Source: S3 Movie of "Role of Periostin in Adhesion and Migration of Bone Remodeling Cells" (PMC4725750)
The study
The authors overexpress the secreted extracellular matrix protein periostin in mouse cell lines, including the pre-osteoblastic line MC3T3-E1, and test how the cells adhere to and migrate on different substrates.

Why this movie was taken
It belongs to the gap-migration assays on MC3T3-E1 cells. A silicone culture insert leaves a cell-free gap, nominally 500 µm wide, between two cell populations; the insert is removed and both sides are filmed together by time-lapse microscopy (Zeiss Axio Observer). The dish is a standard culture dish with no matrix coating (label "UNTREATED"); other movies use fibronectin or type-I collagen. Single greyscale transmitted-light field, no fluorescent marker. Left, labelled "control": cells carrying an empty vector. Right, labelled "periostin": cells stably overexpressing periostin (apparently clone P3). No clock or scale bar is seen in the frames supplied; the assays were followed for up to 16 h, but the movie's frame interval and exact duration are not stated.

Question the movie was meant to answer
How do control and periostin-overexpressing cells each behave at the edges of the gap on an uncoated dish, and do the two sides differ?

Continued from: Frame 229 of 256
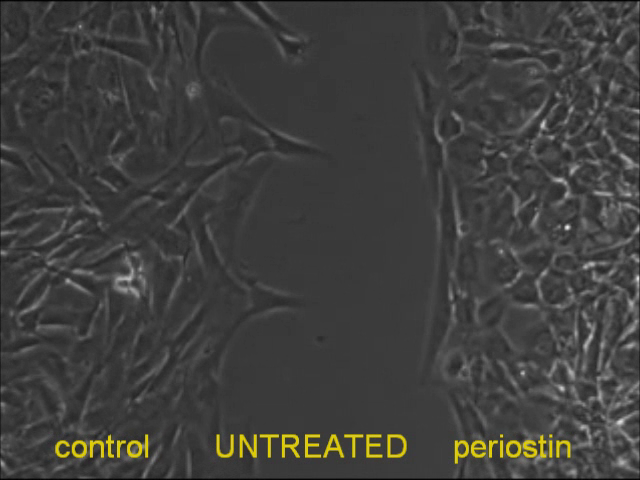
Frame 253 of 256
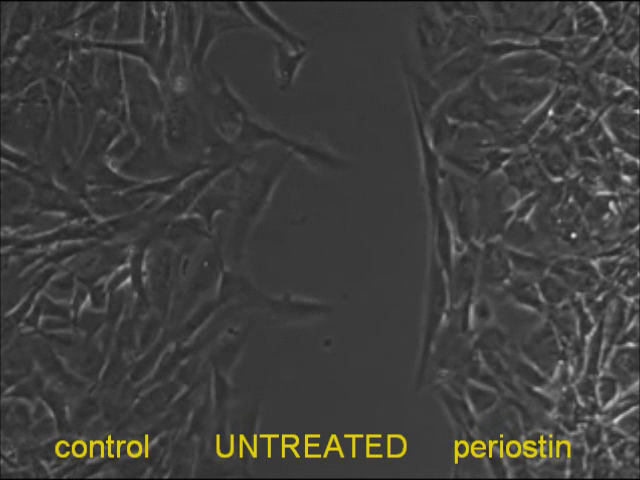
The control leaders are now moving their cell bodies forward as well as their tips. The upper one narrows to a thin neck about midway as its spindle body shifts into the gap, while the lower leader's body advances more gradually. Both still appear tethered to followers, which fits front adhesions holding while myosin pulls the body against a resisting tail. The top cell loses direction, its end splaying and turning along the gap. The lobed interior cell quickly dims and respreads into elongated profiles, strengthening the case for completed division.

On the periostin side, the upper ringed cell and the partly rounded lower one both flatten by mid-interval, the latter leaving a small granular remnant. The edge chain stretches into a long, smooth border that creeps outward, mostly at its upper end, without forming leaders.

The gap remains open: controls reach farther at separate tips, while periostin-overexpressing cells advance less but more cohesively. One field, with unequal crowding from the start, cannot establish that periostin causes this difference.

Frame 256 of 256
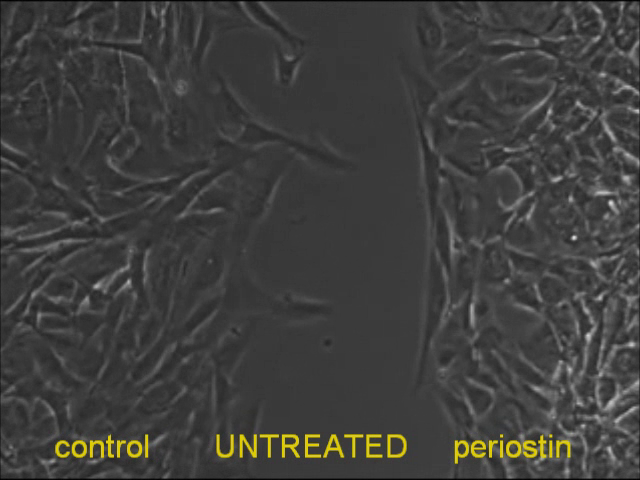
The control sheet loosens behind its lower leader in the last moments. An arched cell border joining that leader's rear to the sheet disappears in one step, leaving a single short border and a smooth, faint area where the arch had been. A cell edge stretched under tension probably let go or respread too thinly to see. The lower leader's tip neither advances nor recoils, so this border was not all that held it. The upper leader's tip creeps slightly farther out, while the top cell's end stays forked along the gap, still without a clear direction.

The periostin-overexpressing edge chain holds its place. Behind it, a cell abruptly takes on a curved, bright outline, perhaps starting to round up or retracting its border; mitosis cannot be judged this late.

The recording ends with the gap open, controls reaching farther at individual tips and the periostin edge smoother. Unequal crowding, clonal differences and shared medium all leave periostin's role unproven here.

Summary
Pre-osteoblasts close a gap by polarising toward free space, gripping the plastic through integrins and pulling their bodies and neighbours along with actomyosin. On uncoated plastic, that grip probably depends on adsorbed serum proteins and matrix the cells secrete. Times are frame numbers, because the interval is not stated; about one frame in three repeats the one before it.

At frame 1 both margins were nearly straight. Through about frame 30 the cells mostly reshaped, faster on the periostin side, where several different cells rounded and respread. Control cells sent out single processes that partly retracted (frames 46-60). Both margins then advanced, the control margin about twice as far. From about frame 133 control cells advanced as a loose front of spindles. Sharp leaders tethered to followers formed by frames 229-253, with smooth arcs between them. Periostin-overexpressing cells crept out as an overlapping chain parallel to the gap, which broke near frame 126 and had re-formed by about frame 154. At frame 256 the gap was narrower but open.

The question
The movie answers this partly. The two sides clearly differ in this field. Measured along the margins, the control edge had on average crossed about 12% of the original gap at frame 102, 22% at frame 169 and 41% at frame 256, with its longest tip at about 62%. The periostin edge had crossed about 5%, 11% and 20%. Periostin overexpression therefore did not speed advance on uncoated plastic here. Whether it slowed advance is unproven: the periostin sheet started more crowded, clones may differ, medium is shared, and this is one field.

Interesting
1. Control edges form leaders, whereas the periostin edge stays a tangential chain (frame 256). This is not a fixed property of the periostin line: in the companion movie on collagen its edge sends out pointed cells by about frame 60, and on fibronectin (about frames 120-150) its elongated cells point into the gap while control edge cells lie along it. Substrate, perhaps together with crowding, therefore seems to set edge polarity. I am confident of the pattern, not the cause. Density-matched independent clones on each substrate, periostin knockdown, actin and phospho-myosin staining, and laser cutting of the edge would test it.

2. Rounding has two outcomes. At least six control cells round up and become two-lobed (near frames 96, 105, 181, 183, 211 and 225), and for the pair at frames 181-183 separate daughters can be followed. On the periostin side one cell clearly does so (frames 163-175), while an edge cell rounds and flattens repeatedly without dividing (frames 138-190). Proliferation may thus add cells to the control side and unstable adhesion may mark the periostin edge, but crowding hides divisions in the periostin interior, so the counts cannot be compared as rates. Labelled histones and paxillin, plus blocking division, would separate these.

3. A band of control cells in the middle of the sheet becomes elongated and lines up toward the margin by about frames 114-133 and stays aligned, most strongly around frames 133-184; the rest of the control interior and the periostin interior show little such order. The alignment precedes the sharp leaders, so leader pull alone is unlikely to have caused it; matrix fibres, flow of cells into the gap or the starting arrangement are other guesses. Traction-force imaging, leader ablation and fibronectin staining would test it.

